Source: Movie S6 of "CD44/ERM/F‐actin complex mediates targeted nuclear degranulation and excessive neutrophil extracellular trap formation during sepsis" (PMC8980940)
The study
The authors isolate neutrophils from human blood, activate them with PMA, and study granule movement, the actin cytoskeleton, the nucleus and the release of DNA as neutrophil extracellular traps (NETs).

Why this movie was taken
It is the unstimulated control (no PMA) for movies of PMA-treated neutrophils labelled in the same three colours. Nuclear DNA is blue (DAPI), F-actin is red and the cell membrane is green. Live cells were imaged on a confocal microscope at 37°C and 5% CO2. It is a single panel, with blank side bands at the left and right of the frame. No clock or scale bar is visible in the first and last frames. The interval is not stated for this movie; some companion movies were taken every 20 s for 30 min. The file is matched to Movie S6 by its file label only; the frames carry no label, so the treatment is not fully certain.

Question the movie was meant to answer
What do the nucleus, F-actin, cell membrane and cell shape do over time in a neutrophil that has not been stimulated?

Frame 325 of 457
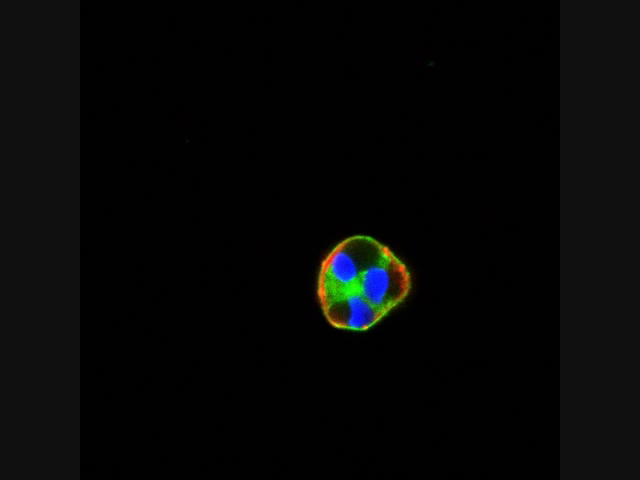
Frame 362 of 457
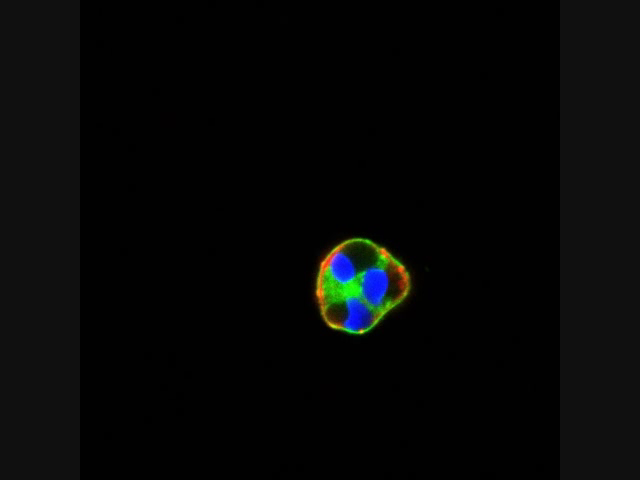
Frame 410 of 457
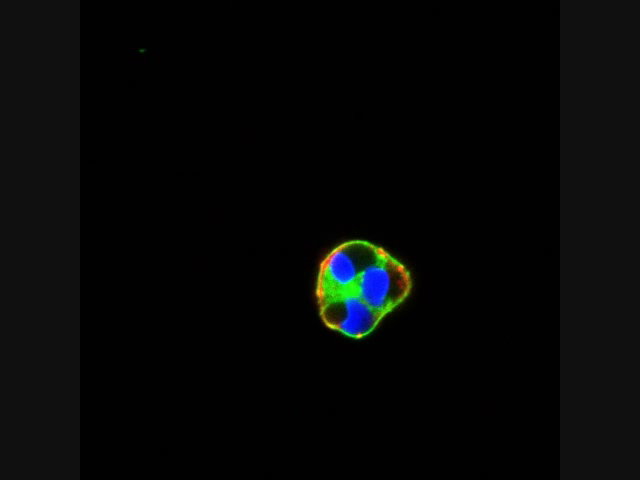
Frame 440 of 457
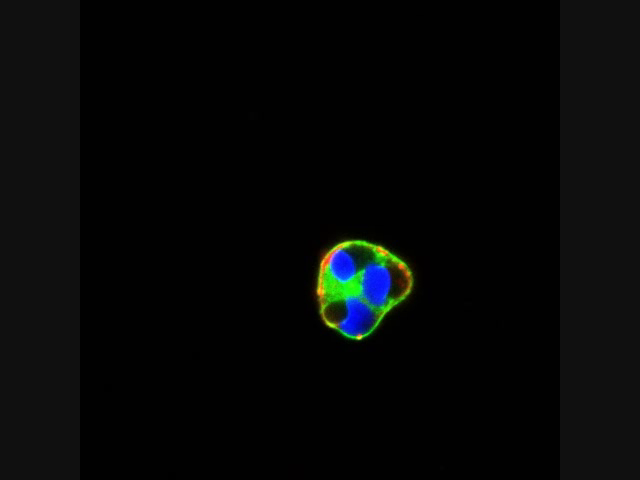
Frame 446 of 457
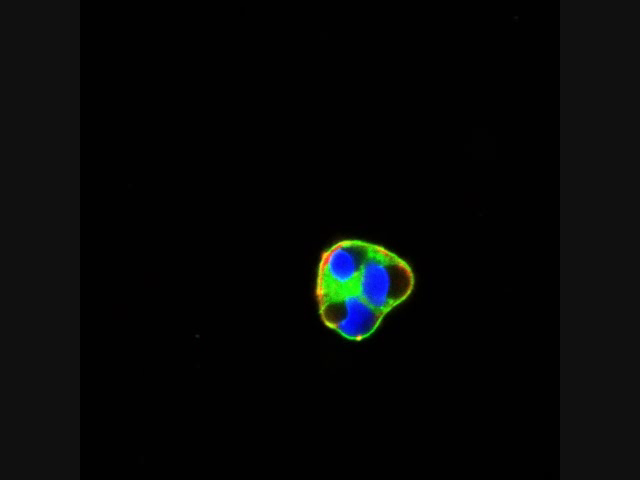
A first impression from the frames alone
Nuclear lobes enlarge in a presumed unstimulated neutrophil without fusing. Seen: all three lobes grow in section, to roughly double in total by the notes' estimate and mostly after about frame 270, while staying separate and sharp-edged. The gaps they leave in the membrane label widen too, so brighter DAPI alone does not explain it. The cell's own section grows much less. Known: in PMA-driven NET formation, chromatin expansion goes with loss of lobes. Inference: there may be a slow swelling state that does not go on to lobe fusion, caused by osmotic stress, dye or light, ageing, or an early spontaneous NET-like step. Flattening of the cell or focus drift remain alternatives, as does a mismatched file (a treated cell).

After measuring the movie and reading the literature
Nuclear lobes enlarge in the one control neutrophil
In the single control cell filmed (1 of 1), described in the paper as showing no significant nuclear change, all three lobes of the nucleus get larger in the imaged section, resembling the early nuclear swelling of a PMA-treated cell; the cause and the true volume change are untested.

What is missing comes first: one cell, one plane, no z-stack, no viability dye, no second control. Volume and cause are untested.

What is seen is that the control nucleus does not look constant. In Movie S6, 3 of 3 lobes of the single cell enlarge in section. At local half-maximum the sum rises about 1.9-fold while the cell section rises 1.2-fold. About a quarter of the growth comes before frame 263, and the rate increases afterwards; the first reader's start at frame 270 is the steep part.

The size of the effect is uncertain. Blue brightens and clips. Multiplying and clipping an early frame shows that brightness alone could raise the measured sum to 1583 px for a doubled signal and 2006 px for a fourfold one, against 2591 px seen. This leaves roughly x1.6 or x1.3 of real growth in those cases, and it overturns the area-above-200 bound I first used. Lobe 3 is the strongest evidence: it clips little and still reaches about twice its simulated area, and the cell edge over it changes from flat to bulging. The frame 266 jump adds no area and outlines stay sharp, but slow drift, tilt or flattening remains possible.

I give 55% to real enlargement, 28% to a change of plane or shape, 10% to brightness alone.

A separate non-fusing state is not supported. One PMA cell in Movie S2 shows the same stage, with recognisable lobes at x1.7 and merging by x2.5, and published imaging says lobed shape is kept in early expansion. S6 ends with growth accelerating and the cleft between two lobes brightening. Against a close match to NET formation, cortical actin persists and DNA stays within the lobes, and the PMA nuclei of S1 and S3 grow about six-fold. The one S7 cell, given cytochalasin and PMA, changes only about 10%.

Light with dye is a possible trigger because UVA and blue light can induce NETosis, as are handling, osmotic change, spontaneous activation or a labelling error. None was tested.

The paper says no significant change in F-actin or nuclei was seen in control neutrophils, citing this movie. All six figures and the supplement text were checked; none plots this. The result is a caution about one control cell: it should not be used as proof of a stable nucleus until nuclear volume is measured in more unstimulated cells with less light.

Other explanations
1. Slow change of focal plane, tilt or flattening, about 28%. For: one plane, no z-stack; neighbouring unlabelled compartments shrink in section late while lobes grow (qualitative); the 445 jump is not a pure shift. Against: no step up at frame 266, outlines stay sharp, same actin patches, local bulge over lobe 3.
2. Brightening and clipping alone, about 10% (raised after). For: a x4-6 gain would reproduce 78-92% of the late summed area. Against: lobe 3 shows little clipping yet doubles; at x6 the simulation overshoots lobe 1 (788 against 695 px) and undershoots lobes 2 and 3 (831 and 750 against 1035 and 861); the cell edge deforms.
3. Other or mixed, about 7%.
Possible triggers of real swelling, not tested and not ranked with confidence: light plus DAPI (UVA and blue light induce NETosis; but S7 with a similar number of exposures is stable, with CytB as a confounder); osmotic or evaporative change (cell section only x1.20); handling or spontaneous activation; accidental PMA or a mislabelled file (the actin pattern fits the S6 caption and S7 lacks red as its caption says).

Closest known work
Nearest: PMC6138659 (Neubert 2018, passages opened). Same: lobed nucleus keeps its shape in the first part of chromatin expansion in live human neutrophils. Differs: PMA, LPS or ionophore given; expansion goes on to fill the cell. Left as new: only that one nominally untreated cell, presented as stable, shows lobe enlargement.
PMC6823194 (Neubert 2019, passages opened): UVA and blue light cause chromatin decondensation without a chemical stimulus, so swelling in an illuminated untreated cell would not be new in kind. Differs: deliberate light dose.
PMC5423591 (passages opened): 405 nm/Hoechst imaging; about 4% NETosis in unstimulated cells, spontaneous death seen after 3 h. Differs: 15 min interval and PI endpoint.
PMC9679651 and PMC10418979: search openings only, not opened.

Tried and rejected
Frames as time points: rejected, about 76 exposures. Area above 200 as a strict lower bound: withdrawn after the gain simulation. Raw x1.9 as the true growth: rejected as inflated. Unsplit half-maximum mask: fuses lobes late. Growth from the frame 266 jump: rejected, sideways with no gain. Areas of the unlabelled compartments: qualitative only, because green brightness rises. Six searches found no paper describing the same state in untreated cells, weak evidence of absence. First script failed on memory.

